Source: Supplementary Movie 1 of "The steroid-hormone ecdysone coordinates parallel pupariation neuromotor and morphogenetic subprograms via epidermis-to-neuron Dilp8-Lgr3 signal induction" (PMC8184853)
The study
The authors study pupariation, the innate behaviour in which a Drosophila melanogaster larva at the end of the third instar reshapes its body into a puparium. They ask how the muscle activity and the changes in the cuticle are controlled, using mutants, RNAi and long-term filming of single animals.

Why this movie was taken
It introduces the reporter used for the later filming. The animal carries the calcium sensor GCaMP6f (green, brighter when calcium rises), expressed in muscle with a custom muscle-specific driver (mhc-LHV2 driving LexAop-GCaMP6f, called mhc»GCaMP). It is viewed under blue light in a dissecting microscope. There is one panel showing a single whole animal on a black background, with no labels. The exact stage, the genetic background apart from the reporter, the frame interval and the scale are not stated in the text available. About half of the frames are repeats of others. Which end of the animal is anterior is not marked.

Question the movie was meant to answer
What does the green signal look like in a living animal with this reporter, where in the body is it seen, and how does it relate over time to the animal's shape and movement?

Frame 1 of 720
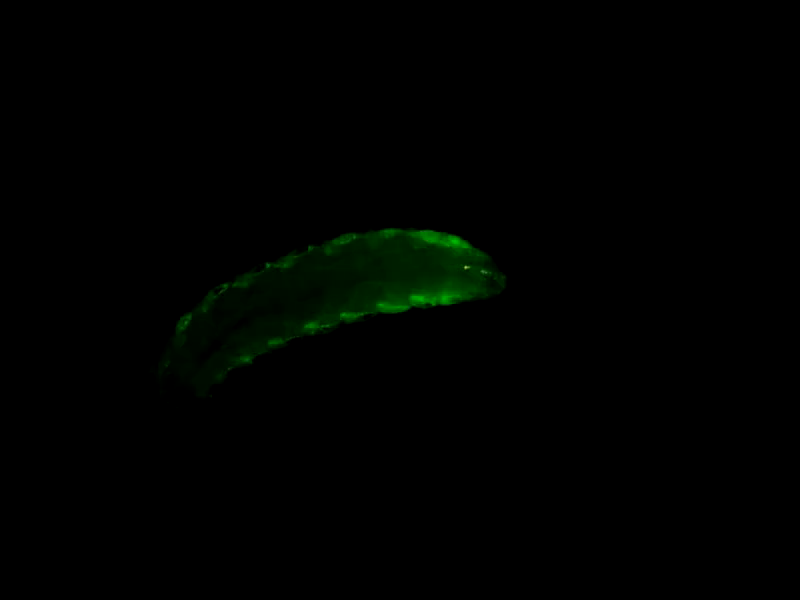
The larva moves and shapes its body with a sheet of body-wall muscles, each a single multinucleate fibre anchored to the cuticle and repeated segment by segment. Motor neurons excite the fibres, calcium enters the cytoplasm and the fibres shorten against the pressurised body fluid, so shortening in one place bends, narrows or lengthens the body elsewhere. In crawling larvae, known from other work, contraction travels as a wave from segment to segment; at pupariation the same muscles reshape the whole animal before the cuticle hardens. GCaMP6f in the muscles should report that calcium, and the movie asks whether its signal tracks movement and shape.

Here the body is elongated and gently curved, with a soft, scalloped outline, so it has not taken on a compact, barrel-like puparium form. GCaMP marks a series of patches along both flanks, matching segmental muscle, and is strongest toward the tapered end, probably the head. Muscles there may hold more calcium, perhaps as part of a contraction, but the flanks also stack muscle edge-on, and one frame cannot separate calcium from tissue thickness or reporter level. The small pale spots near the tip differ from the muscle signal and are probably cuticular structures or gut autofluorescence.

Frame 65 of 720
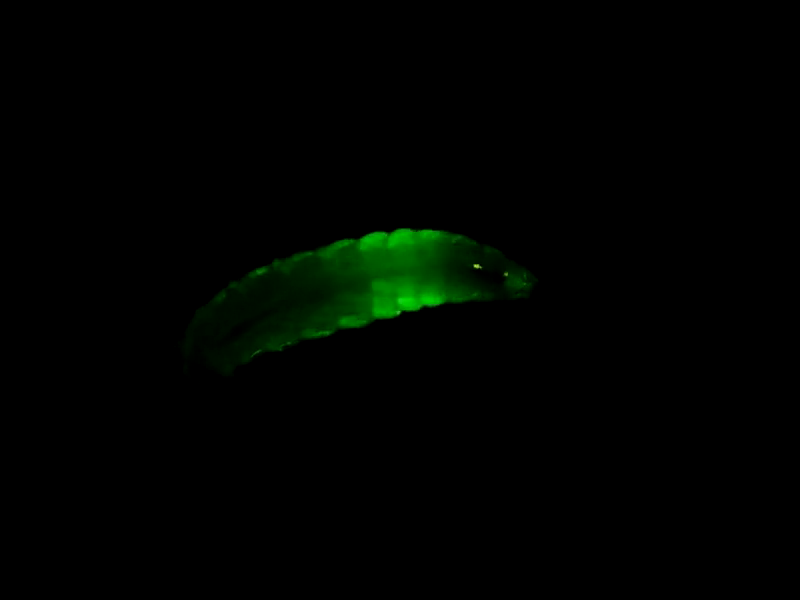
The larva is crawling forward: a wave of muscle calcium starts at the tail and travels toward the head. The strong front-end signal at the start fades as the head stretches forward, so it was probably the end of the previous wave, and the tapered, leading end is the head. For a while the flank muscles stay dim, then GCaMP rises in the rear segments, spreads through the posterior half, and now peaks mid-body while the rear has darkened again.

Both flanks brighten together, in blocks with edges that fit segment borders, as expected if motor neurons drive left and right muscles of each segment together, in sequence. The tail has been drawn forward and the active segments bulge. Bunched muscle would add some brightness, but the large rise and fall probably reports mostly calcium. The head tip brightened separately, before the wave could reach it, suggesting that head muscles are controlled partly independently. This is locomotion, with no lasting shortening of the body.

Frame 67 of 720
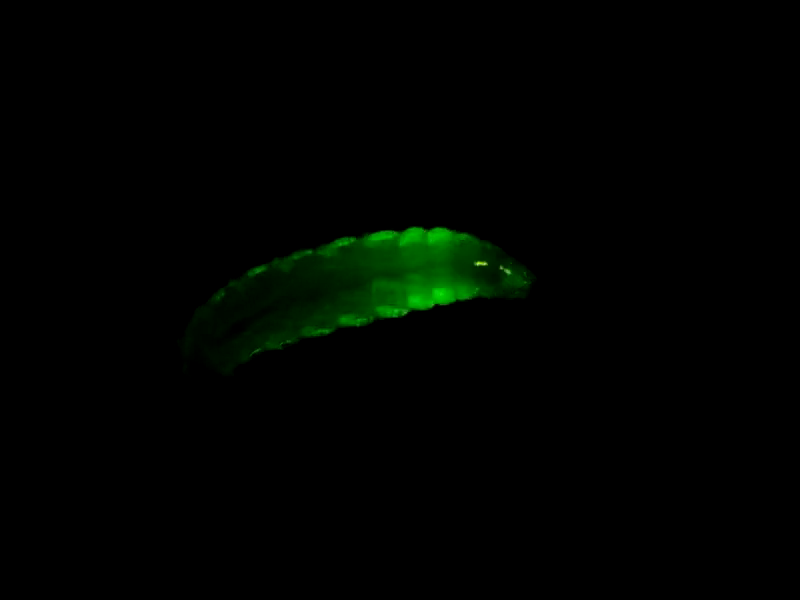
The calcium wave advances about one segment toward the head, with muscles activating at its front and relaxing at its back. GCaMP rises in the segment ahead of the earlier peak and begins to rise in the next, still dimmer one, while the block at the trailing edge loses most of its signal. Two segments are now strongly active, on both flanks together, so left and right muscles remain coordinated.

As the trailing segment dims, it lengthens: its rear border stays nearly in place while its front border moves forward with the bulging, active segments. Probably its muscles are relaxing and being stretched as the segments ahead shorten. That link between signal and shape supports calcium as the main source of the brightness, although bunched muscle still contributes. Tail and head tip barely move, so the wave is passing through the body between them, and the head has yet to be pushed forward.

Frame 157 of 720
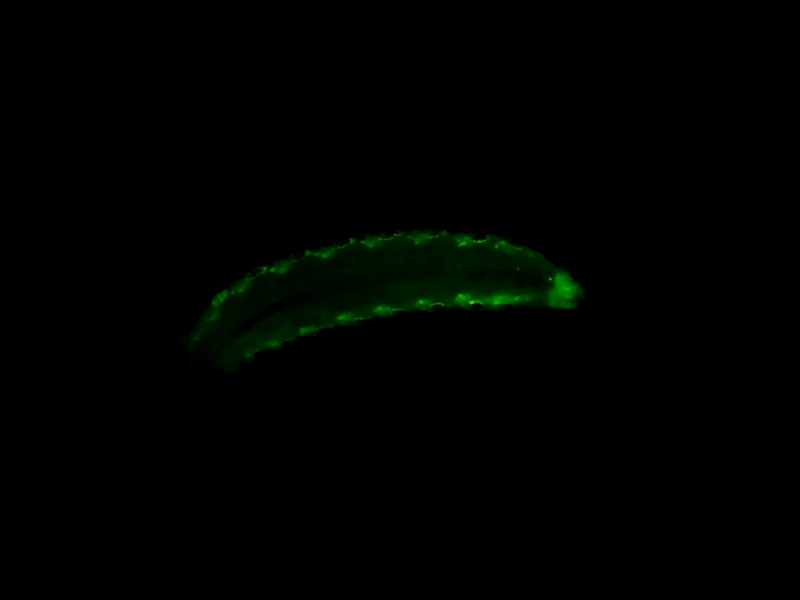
The crawling wave finishes at the front, the trunk muscles relax, and the head then works in a rhythm of its own. GCaMP leaves the mid-body as its last bright blocks reach the segments behind the head; meanwhile the head moves forward while the tail stays put, lengthening the body. Shortening behind the head, followed by re-extension of the relaxed segments, probably drives this advance through the body fluid. The faint segmental patches that remain along both flanks probably show resting GCaMP and overlapping muscle, and no new wave starts at the tail.

Once the trunk is quiet, the head's calcium pulses about every ten frames, roughly a quarter of the time the wave takes to travel the body. With each pulse the rear edge of the head muscle block moves forward by about 3% of body length and the tip edges forward too; both drop back as it dims. The active muscle therefore gathers toward the tip and does not simply retract it. In other work mouth-hook, pharyngeal and head-tilting muscles each have their own motor neurons (PMC4529123); any could contribute here. By the end, GCaMP is stronger on one flank just behind the head, and the head tilts slightly that way, perhaps beginning a turn.

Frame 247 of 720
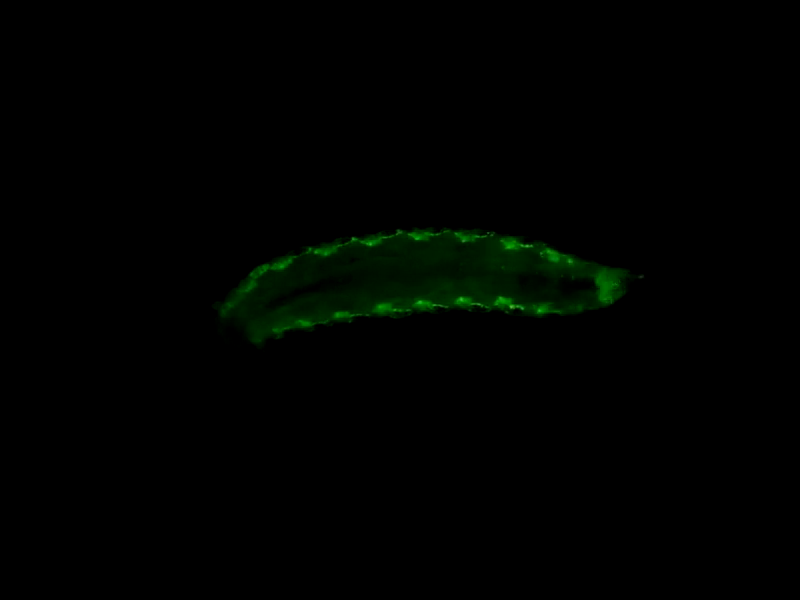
The larva completes another forward stride. GCaMP first rises across the posterior half as the tail is drawn forward, while the head stays nearly in place and the body shortens. The wave then peaks just ahead of mid-body, where active segments are compressed and bulging, and reaches the segments behind the head as the rear dims. As those segments relax and lengthen, the head advances, probably pushed by body fluid as well as released from the shortened trunk.

At the peak, blocks light up across the body-wall face as well as along the flanks, so edge-on muscle thickness cannot explain the rise. Mid-body segments then regain their earlier spacing, so the shortening is reversible.

The head's calcium pulses nearly stop while the wave crosses the trunk, when its brightness holds steady, and return at about the same interval once the trunk is quiet. The head rhythm and the trunk wave therefore seem to take turns. In the new pulses the head is again farther forward when bright than when dim, and late on its tip swings toward the convex flank, probably in renewed probing. The turn I suggested earlier, toward the other flank, did not develop; that asymmetry was probably a brief head movement.

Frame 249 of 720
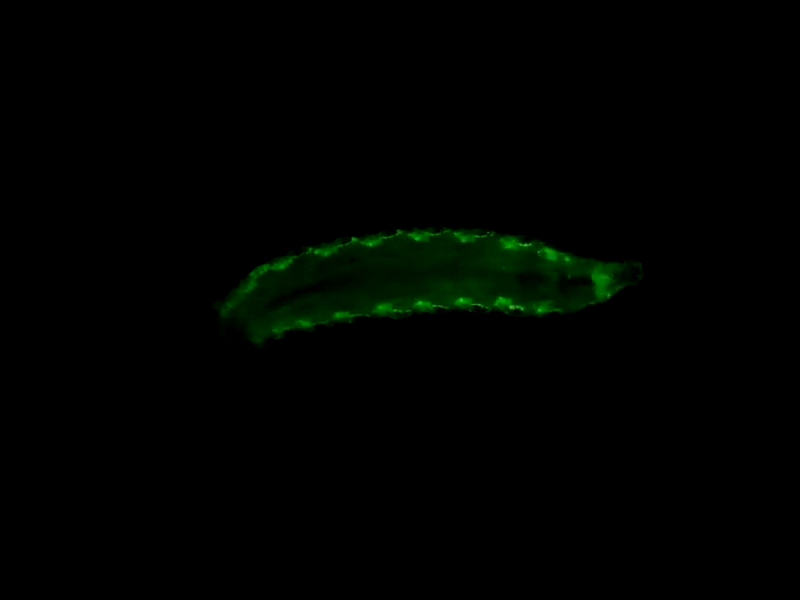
The larva extends its head while the trunk stays at rest, another quick step in its probing. The blunt front end becomes a narrow snout, and its underside changes from rounded to sloping, still directed toward the convex flank. A faint tip structure already lay about as far forward, so the extension was probably under way before this interval.

GCaMP is now low in the snout but still strong in a band across the head just behind it, which narrows and shifts slightly rearward. Retractor muscles at the tip have probably relaxed, letting body-fluid pressure push the soft front segment out, while muscles in the band stay active and may squeeze fluid forward. The band could instead include overlapping mouthpart muscles, which this view cannot separate.

The flank patches keep their brightness and spacing, and the tail does not move, so no crawling wave drives this change. Head tip and band are therefore probably controlled differently even within the head.

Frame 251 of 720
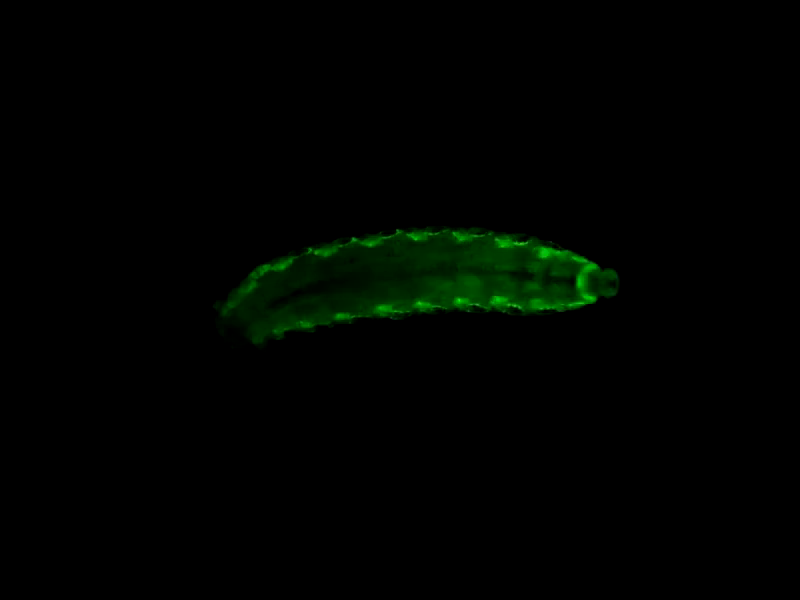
The larva pulls its head back and swings it from the convex flank to the trunk's line, ending the reach toward that side. Muscles in the segments just behind the head probably drive this: their GCaMP rises along both flanks and in paired patches on the body-wall face, and the stretch between the front trunk patches and the head band shortens by roughly a quarter. As these muscles shorten, they probably draw the soft snout into the segment behind, leaving a short, blunt tip within a broad collar.

The rise is not equal on the two sides. It is about 40–70% on the concave half of the front trunk, toward which the head is moving, and about 30–40% on the convex half. Stronger contraction on the concave side probably turns the head while activity on both sides pulls it back, though slight roll could add to the difference.

The band moves rearward and becomes a bright crescent. Calcium has probably risen there, but folded, overlapping muscle could add brightness. Because the band brightens during retraction, my suggestion that it squeezes fluid forward now looks less likely.

The rear trunk and tail stay still, so no forward wave from the tail causes this. A backward wave, which in other larvae begins at the front, is not excluded, but the uneven rise fits the start of a bend better.

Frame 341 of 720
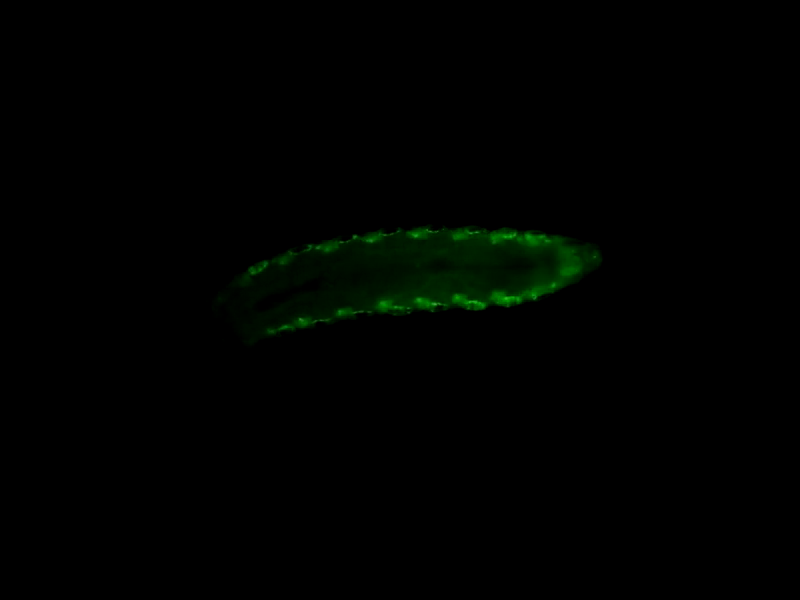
The larva makes a wide head cast, then straightens and retracts its head, all without taking a stride. The front third bends sharply toward the concave flank, holds there briefly, and returns to the trunk's line. Muscles on the inner side probably shorten to make the bend, since segments there are compressed and their body-wall patches brighten at the hinge. GCaMP is also strong along the stretched outer flank, so the turn is not simply one side on and the other off; co-contraction may stiffen the front, although twisting could expose more muscle there.

After straightening, the segments behind the head brighten on both flanks, and the front becomes short and blunt. As this signal fades, the head extends again and tapers, linking paired calcium to reversible retraction.

The tail stays put and the rear trunk dims rather than activating in turn. That makes the backward wave I considered earlier unlikely, and favours local control of the head and front segments.

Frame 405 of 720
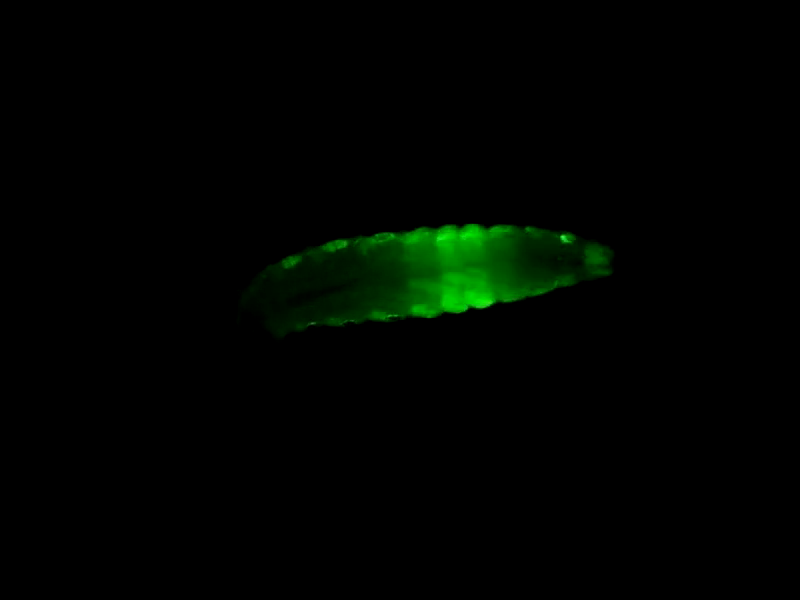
The larva stops probing and starts another forward stride, while its head keeps pulsing until the wave takes over. The snout first stretches into a dim point; then head GCaMP rises and falls about every ten frames. In each pulse the tip broadens and moves forward, and it slips back as the signal fades, so these head muscles do not act like the paired segments behind the head, whose activity drew the front in. Several pulses come before the rear trunk brightens and one comes as it does, so a pulse does not by itself announce a stride.

Next, GCaMP rises modestly in the rear as the tail begins moving forward, then much faster at mid-body, where two segments peak on both flanks. The head's pulses now stop and its brightness holds steady, as in the earlier stride. Lengthwise streaks across the active body wall fit longitudinal muscles shortening those segments. The rear is already dimming, the body is shorter, and the head tip has slipped back slightly, probably pulled by the contracting trunk.

A patch behind the head brightens on the convex flank alone well before the wave and stays bright as it approaches, so local control there continues during the stride.

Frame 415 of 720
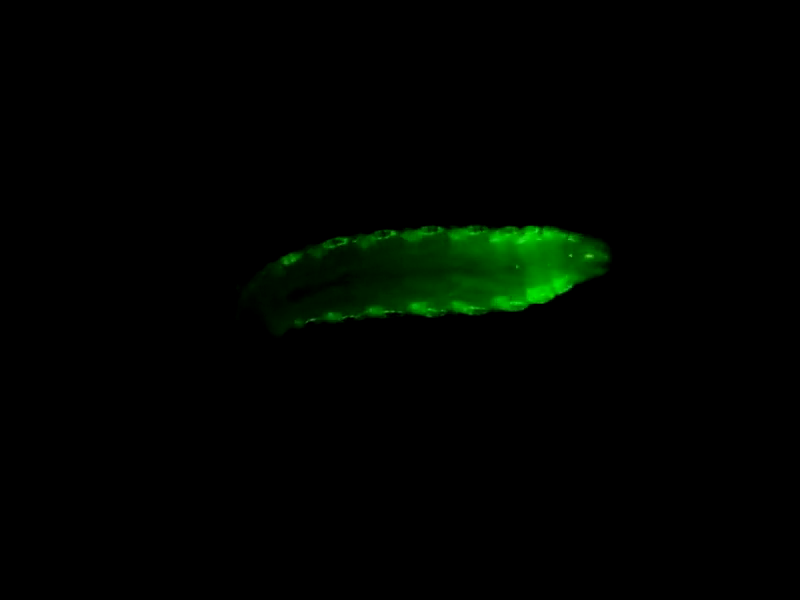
The larva carries this stride's wave from mid-body to the segments behind the head, completing the part that shortens the front of the trunk. GCaMP rises in each next segment on both flanks while it falls behind. The leading edge advances nearly steadily, about two resting segment lengths over the interval, or one segment every five frames or so, while the brightest point hops because a whole segment brightens together. The mid-body segments regain their wider spacing as the segments behind the head become packed together, so shortening is passed forward: relaxing muscles are probably stretched as those ahead contract.

The tail stays put and the head tip ends slightly behind its starting position, so the trunk is redistributing its length between two nearly fixed ends, before any forward thrust of the head. Meanwhile the squared snout becomes rounder and then more tapered, perhaps as head muscles relax.

The one-sided patch behind the head also fades as the paired wave approaches, which supports separate local control rather than an early arrival of the wave.

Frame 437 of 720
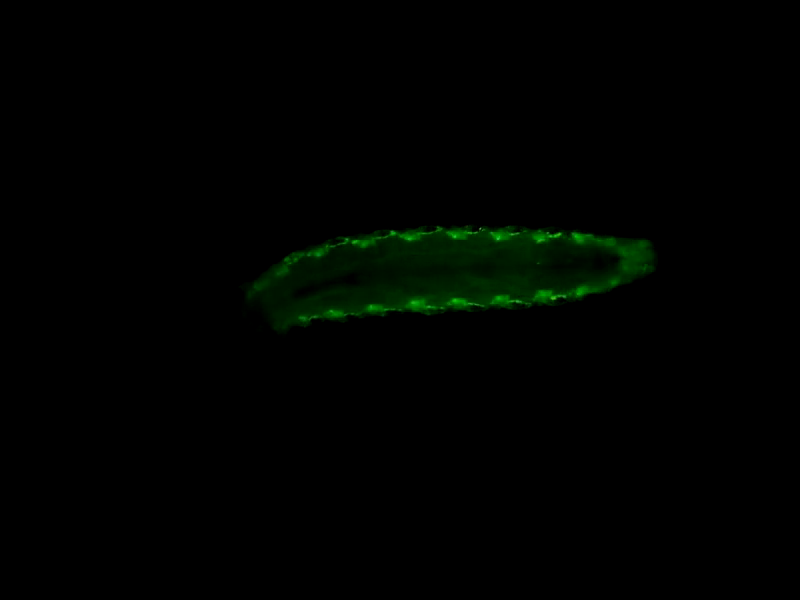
The larva completes the stride: the wave runs out behind the head, the trunk relaxes, and the head is thrust forward while the tail stays anchored. This happens in two steps. First, the front two active blocks move forward on both flanks and spread apart while they are still bright, carrying the head with them. The segment spacing widens within a few frames, before GCaMP has fully faded, so re-extension does not wait for complete relaxation; residual brightness may also partly reflect slow calcium clearance and sensor decay. Then the blocks stop and dim toward the resting patches, and the head alone keeps advancing, quickly at first and then slowly. Body-fluid pressure freed from the shortened trunk probably pushes the soft head out.

A moderate GCaMP band stays in the head as the trunk quiets, and the tip alternates between pointed and blunt, ending broad and squared at its farthest reach. As in the earlier pulses, a blunt, active head is an extended one, which suggests that the head rhythm and probing have resumed now that the wave has gone.

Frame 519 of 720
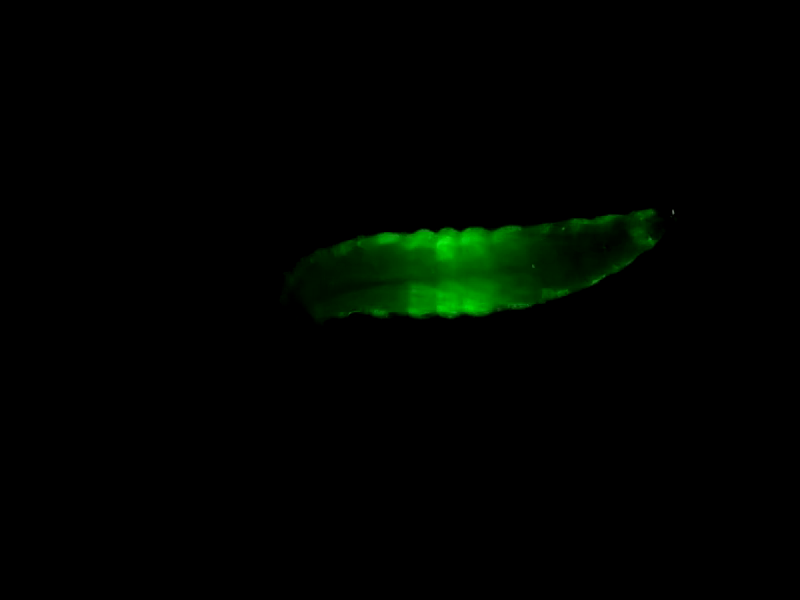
The larva probes again, turns its head and front segments toward the convex flank, and then starts a stride with that bend in place. The snout first narrows and extends from a bright head band, with paired patches lighting behind it; then the front third swings over. GCaMP rises on both the compressed inner flank and the stretched outer one, so co-contraction again seems to accompany bending. The front then dims but keeps a gentler curve, so holding it probably needs less muscle activity than making it. Unlike the earlier cast, this one is not straightened before crawling resumes and may redirect the stride.

The trunk stays at rest throughout the cast. GCaMP then rises in the rear as the tail moves forward, and the wave reaches mid-body, where bulging segments are brightest and the rear has dimmed. The head tip hardly moves, so the body shortens between them. Active body wall lies on both sides of a darker midline, fitting paired left and right longitudinal muscles.

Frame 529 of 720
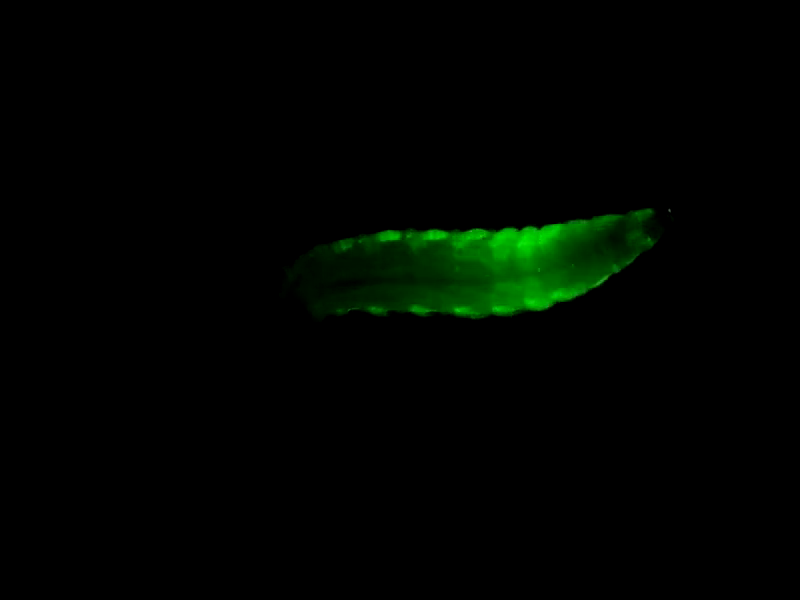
The larva carries its calcium wave about two segments forward into the bent front of the trunk. The leading edge advances nearly steadily, about one segment every five frames as in the previous stride, while the bright peak hops from segment to segment because each pair of blocks brightens as a unit. Behind it, the body-wall face darkens, the discrete flank patches stand apart again, and mid-body segments lengthen, as in earlier strides. The tail stays fixed and the head tip slips back only slightly, so length is again being redistributed between the two ends.

The new feature is the bend. Active segments pack more tightly on its inner flank than its outer one, which bending alone would produce. Inner GCaMP at the peak is also about a fifth brighter. However, that flank was already brighter by nearly the same ratio at rest, just before the stride, and the signal rises about threefold on both sides. The brightness difference therefore more likely reflects how the body is rolled toward the viewer than stronger contraction of the inner muscles. The wave recruits both sides of each bent segment. Whether the larva is steered remains to be seen, since the head has not yet been thrust forward.

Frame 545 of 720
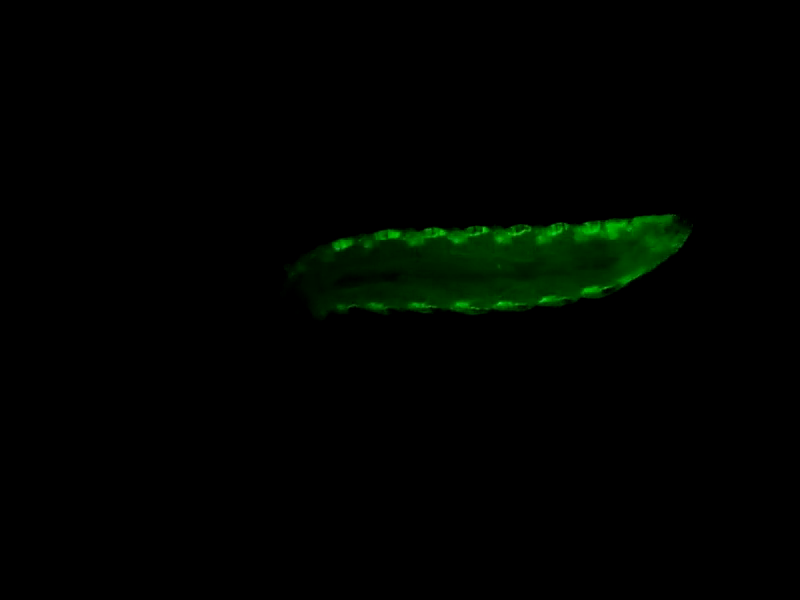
The larva ends the stride: the wave runs out behind the head, the trunk relaxes, and the head is thrust forward from a fixed tail. GCaMP first moves into the front segments on both flanks and fades from mid-body, where segments regain even spacing while the head tip gains little ground. Only once most of the signal has dropped does the head advance sharply, taper, and then nearly stop. Most of this thrust therefore follows relaxation, probably as body fluid extends the soft front.

Inner-flank blocks behind the head look brighter to the end, but the signal stays above half its peak for about the same time on both flanks, and the inner flank was already the brighter one at rest. Prolonged inner activity is therefore not shown. Packed segments there spread apart and the bend partly opens as the wave leaves. The head advances mainly along the trunk's line but stays offset toward the inner flank, so steering is weak at most. Head GCaMP then fills in toward the tip without retraction, probably renewed local activity, while resting flank patches resolve into striped bundles.

